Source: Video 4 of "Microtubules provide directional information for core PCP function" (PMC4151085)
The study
The authors study how the polarity of wing epithelial cells is lined up with the tissue axes. They examine apical microtubules, the Fat/Dachsous/Four-jointed system and the core polarity proteins, including Dishevelled (Dsh), using fixed tissue, electron microscopy, live imaging and modelling.

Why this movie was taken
It is a mutant counterpart to films of normal Dsh::GFP. It shows a living pupal wing at 24 h after puparium formation, in a dsh1 mutant (an allele of the core polarity gene dishevelled). The single grey channel is Dsh1::GFP, the mutant protein tagged with GFP; the authors track its spots as vesicles. Confocal imaging, with vesicles scored at the level of the adherens junctions. One panel, no labels, clock or scale bar. The methods give 5 s between images, so 48 frames would span about 4 min if each is one time point. Proximal is left and anterior up in the related figure panels; this is not stated for this movie.

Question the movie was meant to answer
Do Dsh1::GFP vesicles move in a dsh1 mutant wing, and if so, how and along which directions?

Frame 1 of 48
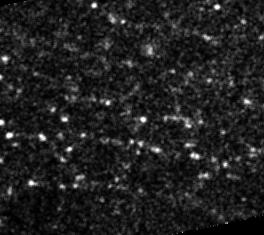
This is the pupal wing epithelium, a sheet of cells that each learn which way is distal. Other work shows that at this stage Dishevelled normally gathers with Frizzled at the distal junctions, opposite Van Gogh and Prickle on the proximal side, and feedback across junctions sharpens that asymmetry. Vesicles carrying core proteins also travel along apical microtubules, which lie roughly along the proximodistal axis and whose slight plus-end bias is thought to be set by Fat/Dachsous/Four-jointed. The dsh1 lesion, in the DEP domain, weakens Dishevelled's membrane recruitment and disables its polarity function while largely sparing Wingless signalling. The experiment therefore asks whether vesicle transport, and any directional bias in it, persists when core polarity fails.

Here Dsh1::GFP sits mostly in discrete bright puncta over a dim, grainy cytoplasmic background, and no continuous honeycomb of junctions or distal zigzags is visible, consistent with poor junctional retention. Several puncta are elongated or paired, often close to the field's long axis, perhaps reflecting movement during the scan or clusters on a shared track. One thin, bent strand ending in a brighter spot could be a remnant of junctional Dsh1 or a row of unresolved vesicles. A single frame cannot tell moving vesicles from static clusters, so transport is still untested.

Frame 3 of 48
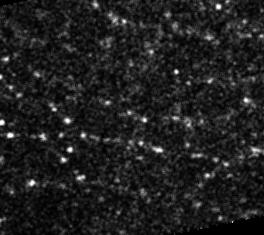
The Dsh1::GFP puncta behave as at least two populations over what is probably about 10 s. Many bright ones hold their positions relative to one another, apart from a slight shift shared across the tissue toward the putative distal side, so these are probably tethered or paused clusters. Others change from image to image: two neighbouring spots fade, a companion appears beside a formerly single punctum and persists, and a paired cluster flattens into a dimmer row. Such turnover fits vesicles arriving, leaving or moving out of the junctional plane, although focus changes would look similar. One small punctum brightens and shifts slightly more than its neighbours along the long axis, a hint of transport at most.

The bent strand breaks into faint fragments while its bend stays put. When the three images are aligned and averaged, it returns as one of several faint, beaded lines that resemble elongated cell outlines. This favours junctional Dsh1 held near the limit of detection over a chance row of vesicles. No directional bias can be read yet, and the shared drift must be subtracted before any step is called distal.

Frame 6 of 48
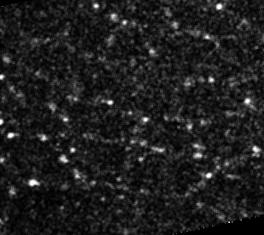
Dsh1::GFP now gives its first reasonable case of directed transport. A bright punctum in the upper middle of the tissue leaves its position and, if it is the same object each time, appears farther along the field's long axis in the next two images. It takes two similar steps the same way, dimming as it goes, and is then lost. A vesicle carried along an apical microtubule and leaving the junctional plane would look like this, though a few seconds between images leaves its identity unproven. The heading would be distal if this movie is oriented like the related figures. Another punctum shifts the same way, then halts beside a persistent elongated cluster, perhaps docking or pausing. Two candidates cannot establish a bias.

Most bright puncta still hold their places. Faint branched and hooked threads surface briefly between some of them, resembling cell outlines, so a weak, patchy junctional pool of Dsh1 probably remains and may anchor the static clusters.

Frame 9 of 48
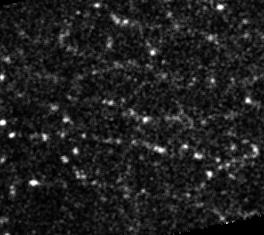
The wing cells still hold much of their Dsh1::GFP at fixed sites, while a smaller fraction changes place, with at most one new transport candidate. A bright punctum appears beside the persistent elongated cluster, then takes one step along the long axis, the same heading as the earlier candidates. Its origin is unclear: it could be the fading upper member of the nearby pair, which would mean it first moved the opposite way and then reversed. That ambiguity leaves any directional bias undecided.

Elsewhere, a pair becomes a hook that persists into the next image, and two upper puncta join into a bent strip. A row of faint beads also keeps its place, close to the long axis. These fit weak Dsh1 retention along cell boundaries, though beads on a microtubule would look similar.

One anchored punctum dims and then returns in place, probably through focus or slight vertical movement. Disappearance alone is therefore poor evidence that a vesicle has left.

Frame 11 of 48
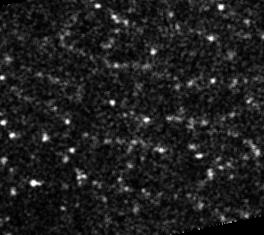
Dsh1::GFP keeps moving toward the putative distal side, while the only opposite shift is probably a jiggle. The punctum that appeared distal to the elongated cluster advances again in each image, dimming partway. Its drift-corrected steps shrink, but fixed clusters on either side stay put, so this is the same heading kept over several images, as expected of a vesicle carried on a roughly proximodistal microtubule. Near the proximal side, another punctum shifts the opposite way in one step while its neighbour follows only the tissue drift. That step merely returns it to where it sat two images earlier, so it fits a tethered vesicle wobbling near an anchor better than a proximal run. Movement in both directions is therefore not yet shown.

Elsewhere, a close pair becomes one bright punctum, either because the vesicles merged or because the weaker one left the plane. A faint, branched strand persists at one site despite changing in detail, and a hook opens into a short strip. Aligned averaging of these images brings out long, bent outlines of neighbouring cells, which supports a weak but extended boundary-associated Dsh1 pool, separate from the moving puncta.

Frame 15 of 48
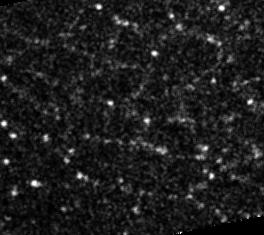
Dsh1::GFP completes a sustained run toward the putative distal side. The punctum already moving distal to the elongated cluster spreads and dims, advances past its fixed neighbour and brightens, with its largest step last. Followed from its first appearance, it has kept one heading for about 35 s and covered roughly a fifth of the cell's length, well clear of the visible outline. A vesicle on an apical microtubule fits this well, although during its dim phase signal could have shifted between adjoining clusters. Another punctum takes two smaller steps with the same heading, then vanishes. A third separates from a bright fixed spot and moves the opposite way in two short steps. This is a better proximal candidate than the earlier jiggle, because the gap to the fixed spot widens each time.

The cells also reveal more of their outlines. Beyond a formerly single upper punctum, faint signal now bends around what looks like one side of a cell, while the beaded row holds its course and joins the persistent cluster more continuously. This strengthens the case for a weak junctional Dsh1 pool and makes the row more likely a boundary than vesicles queued on a microtubule, though slight focus changes may expose it.

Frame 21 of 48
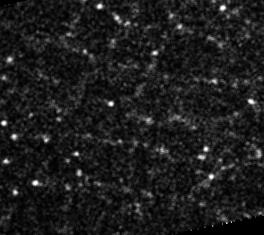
The wing cells now carry Dsh1::GFP in sustained runs both ways within one small region. Beside a stationary punctum, an upper partner advances toward the putative distal side in similar steps through five successive images, then almost stops. It follows nearly the same lane as the previous runner, so it is either a second vesicle on a shared track or the first one after a jump back. Steady travel past a fixed neighbour fits a motor-driven vesicle on an apical microtubule better than tissue drift or jiggling.

Nearby, the smaller punctum that had separated from its bright fixed spot keeps moving the opposite way in nearly every image, at about a third of the speed, until the gap has roughly doubled; then it fades. Directed movement over half a minute is more than local wobble, and it runs inside the cell rather than along the visible boundary. Mixed microtubule polarity or an opposing, slower motor would both explain it.

A faint oblique strand emerges from that fixed bright spot toward a persistent cluster and by the end also extends beyond its other side. The spot is probably Dsh1 held on a cell boundary, supporting junctional anchoring of the static pool. A distal bias remains unproven.

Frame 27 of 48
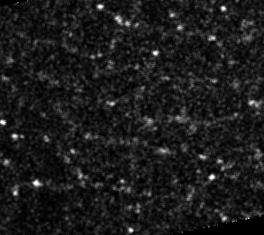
The wing cells show more stops and local returns of Dsh1::GFP than sustained travel in this interval. The punctum that travelled distally holds still, then abruptly vanishes, so it left the plane, was bleached or dispersed; no docking is shown. The slow proximal runner flickers at the place it had reached without advancing, as if it had met a tether. In the upper tissue, a punctum edges past a fixed partner, covers most of its distance in one step toward the putative distal side, then stops for several images. That run ends on a faint cup-shaped cell outline, so it may be Dsh1 rearranging along a junction.

In the lower proximal half, another punctum takes two steps the opposite way and halts above a fixed spot. It ends close to where it had sat just before a brief distal jump, so it is better read as an excursion and return than as a proximal run. Near the lower margin, a bright punctum begins to move distally by the end.

Pauses, spurts and returns fit vesicles that engage motors intermittently and are caught again. Other puncta brighten or fade in place, including a central one that dims and partly recovers, so the fixed pool still dominates. Any distal bias needs systematic counting.

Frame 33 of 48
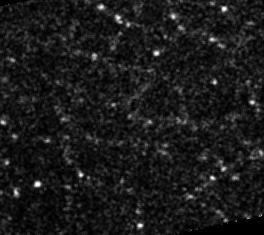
The wing epithelium moves Dsh1::GFP distally in short bursts that end in long pauses. Near the lower margin, a bright punctum moves obliquely past a fixed cluster over the first images, then parks; its later shifts are no larger than the tissue's own jitter. It can be followed throughout while the bright spot in the neighbouring proximal region barely moves, so tissue drift cannot explain the burst. A motor-driven vesicle that is then tethered fits, but motors are inferred here.

In the lower proximal half, the punctum above a fixed spot is replaced within one image by one well to its distal side, which pauses and then comes back toward the same place in successive, fading steps. If it is one object, this is an excursion and return, and its homeward leg is among the faster proximal movements seen. A second candidate heads the same way: a punctum appears just distal to the fading elongated cluster and steps back toward it in two unequal moves, from an unclear source.

Most other puncta flicker in place. A beaded strand repeatedly surfaces beside one such fixed punctum, and fainter threads link others, again suggesting a weak junctional pool. Two-way traffic is now well supported; a bias remains untested.

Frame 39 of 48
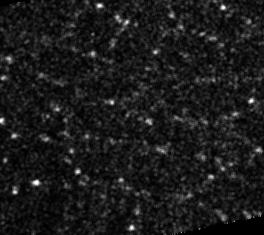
The wing cells still carry Dsh1::GFP both ways along the long axis, and one cargo probably reverses. A punctum leaves the upper edge of the persistent elongated cluster toward the putative distal side, taking its largest step first, slowing and nearly halting over several images, then vanishing. The cluster and neighbouring bright spots barely move, so this is no tissue drift. It may be the punctum that earlier stepped back to the cluster, but that link is unproven.

Near the lower margin, the bright punctum that had crept distally idles beside its fixed cluster, then moves the opposite way, with its largest step last. If it is one vesicle, it either switched between opposing motors or moved onto a microtubule of opposite polarity; neither can be resolved here.

Other puncta dim and recover in place, and a beaded branch resurfaces below the upper pair, consistent with sparse junctional Dsh1. Motility thus persists in dsh1 cells, but the balance of directions still needs counting.

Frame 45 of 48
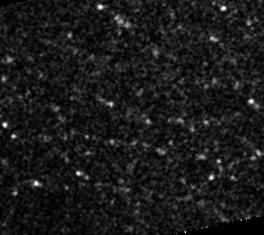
The wing cells complete one Dsh1::GFP return trip and start another outward one. Near the lower margin, the punctum that had reversed keeps moving toward the putative proximal side, dims, and stops about where its distal run began; only then does it jitter and fade. Its reversal was therefore a sustained run, and if it is one vesicle it has gone out and back along nearly the same path.

In the lower proximal half, a punctum in a bent row appears to leave it distally in a long step, then a shorter one, dimming. If it is one object, this is a vesicle departing along a microtubule, and it sets out from the site of the earlier excursion and return. Along the upper edge of the persistent elongated cluster, a faint punctum also edges distally over a few images. At the proximal edge of the field, a bright punctum makes one oblique step toward a fixed neighbour and stops, but it is partly cut off before the step and ends near a place it held earlier, so this is weak evidence for transport.

The bent row briefly joins longer beaded lines that enclose much of a cell-like outline, with several fixed puncta on it. This supports a weak junctional pool holding the static Dsh1. Other puncta blink in place. These few outward and homeward moves cannot establish a bias.

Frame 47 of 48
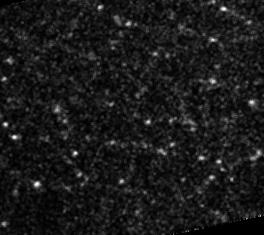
The wing cells move Dsh1::GFP toward the putative proximal side once more, probably as the return leg of the last outward trip. Proximal to the beaded row, the faint punctum that had just stepped away from the bent row takes two steps back toward it, the second longer, and brightens as it goes. Nearby fixed puncta hold their places, so tissue drift cannot explain it. A vesicle that switches between opposing motors, or one still attached to an elastic tether, would go out and back in this way, although two steps and the brightness change leave its identity uncertain. The faint punctum beside the elongated cluster almost stops.

Most other change happens in place. The beaded row blurs, then returns along the same course, and a bright punctum above it vanishes and comes back dimmer at the same site, as weak Dsh1 at a boundary passing through focus would. A beaded line also surfaces between two fixed upper distal puncta, suggesting that they share a boundary.

Vesicle-like movement thus persists in dsh1 cells, in both directions, though some of the proximal movement is homeward; a distal bias remains unproven.

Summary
The pupal wing epithelium normally sorts Dishevelled to distal junctions, and vesicles carrying core proteins travel on roughly proximodistal apical microtubules. In this dsh1 wing, single images show Dsh1::GFP mostly as scattered puncta. Aligning and combining them reveals a weak but nearly complete mesh of elongated cell outlines, with most fixed puncta sitting on it. At about 5 s per frame, the 47 usable images (the last is blank) cover nearly 4 min. The tissue drifts by about one punctum width toward the putative distal side, mostly in the first 100 s, and the signal bleaches by about a fifth.

A smaller fraction moves, largely through cell interiors. A fast distal-heading candidate appears at 10–20 s. Sustained distal runs follow at 35–70 s and 75–95 s along nearly the same lane, with a slower proximal run beside them at 60–95 s. A lower-margin punctum moves distally at 125–140 s, parks, and returns to its start at 175–205 s. Another punctum makes repeated distal excursions and returns, the clearest at 130–155 s and 210–230 s. No distal zigzags form. Motors and microtubules are inferred throughout, not seen.

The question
The movie answers partly. Dsh1::GFP puncta do move in the dsh1 wing, in short, stop-and-go runs mostly along the long axis and in both directions. After drift correction, four-image runs number 11, against about one when the images are shuffled. These windows overlap and come from about five outward movements toward the putative distal side, two the opposite way and one crosswise; the slow proximal run in frames 13–20 is missed. The best distal evidence is in frames 8–15, 16–20 and 26–29, and the best proximal evidence in frames 13–20 and 36–42. The excess of distal headings is suggestive, but so few objects, some of which return, cannot establish a bias. The same search in one film of normal Dsh::GFP also favours this heading, and found no runs in the other; rates cannot be compared between films. Other work reports distally biased Dsh vesicle movement in normal wings (PMC4810745). Orientation is assumed, and identities between images are uncertain.

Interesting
1. The junctional pool is weak rather than absent: fixed puncta lie on outlines that recur independently in both halves of the movie. Dsh1 may still cluster at particular boundaries despite weak membrane recruitment. I am fairly confident of the outlines, less so of the cause. Co-imaging with E-cadherin and Frizzled would test position, and photobleaching would show how fast Dsh1 exchanges.

2. Two puncta go out distally and come back to their starting sites (frames 26–42 near the lower margin; frames 27–32 and 43–47 in the lower proximal half). Opposing motors may share one cargo, the vesicle may switch microtubules, or a tether may pull it back. I am moderately confident of the returns, with little basis for choosing a mechanism. Faster imaging with a microtubule or plus-end marker, and acute dynein or kinesin inhibition, would help separate these.

3. One lane distal to the persistent elongated cluster carries distal-heading puncta repeatedly (frames 8–15, 16–20 and 34–38). This could be one long-lived microtubule or bundle, perhaps supplied from the cluster. I am moderately confident that the lane is reused, but no departure from the cluster itself is clear. Imaging microtubules with Dsh1, and photoconverting Dsh1 in the cluster, would test both ideas.

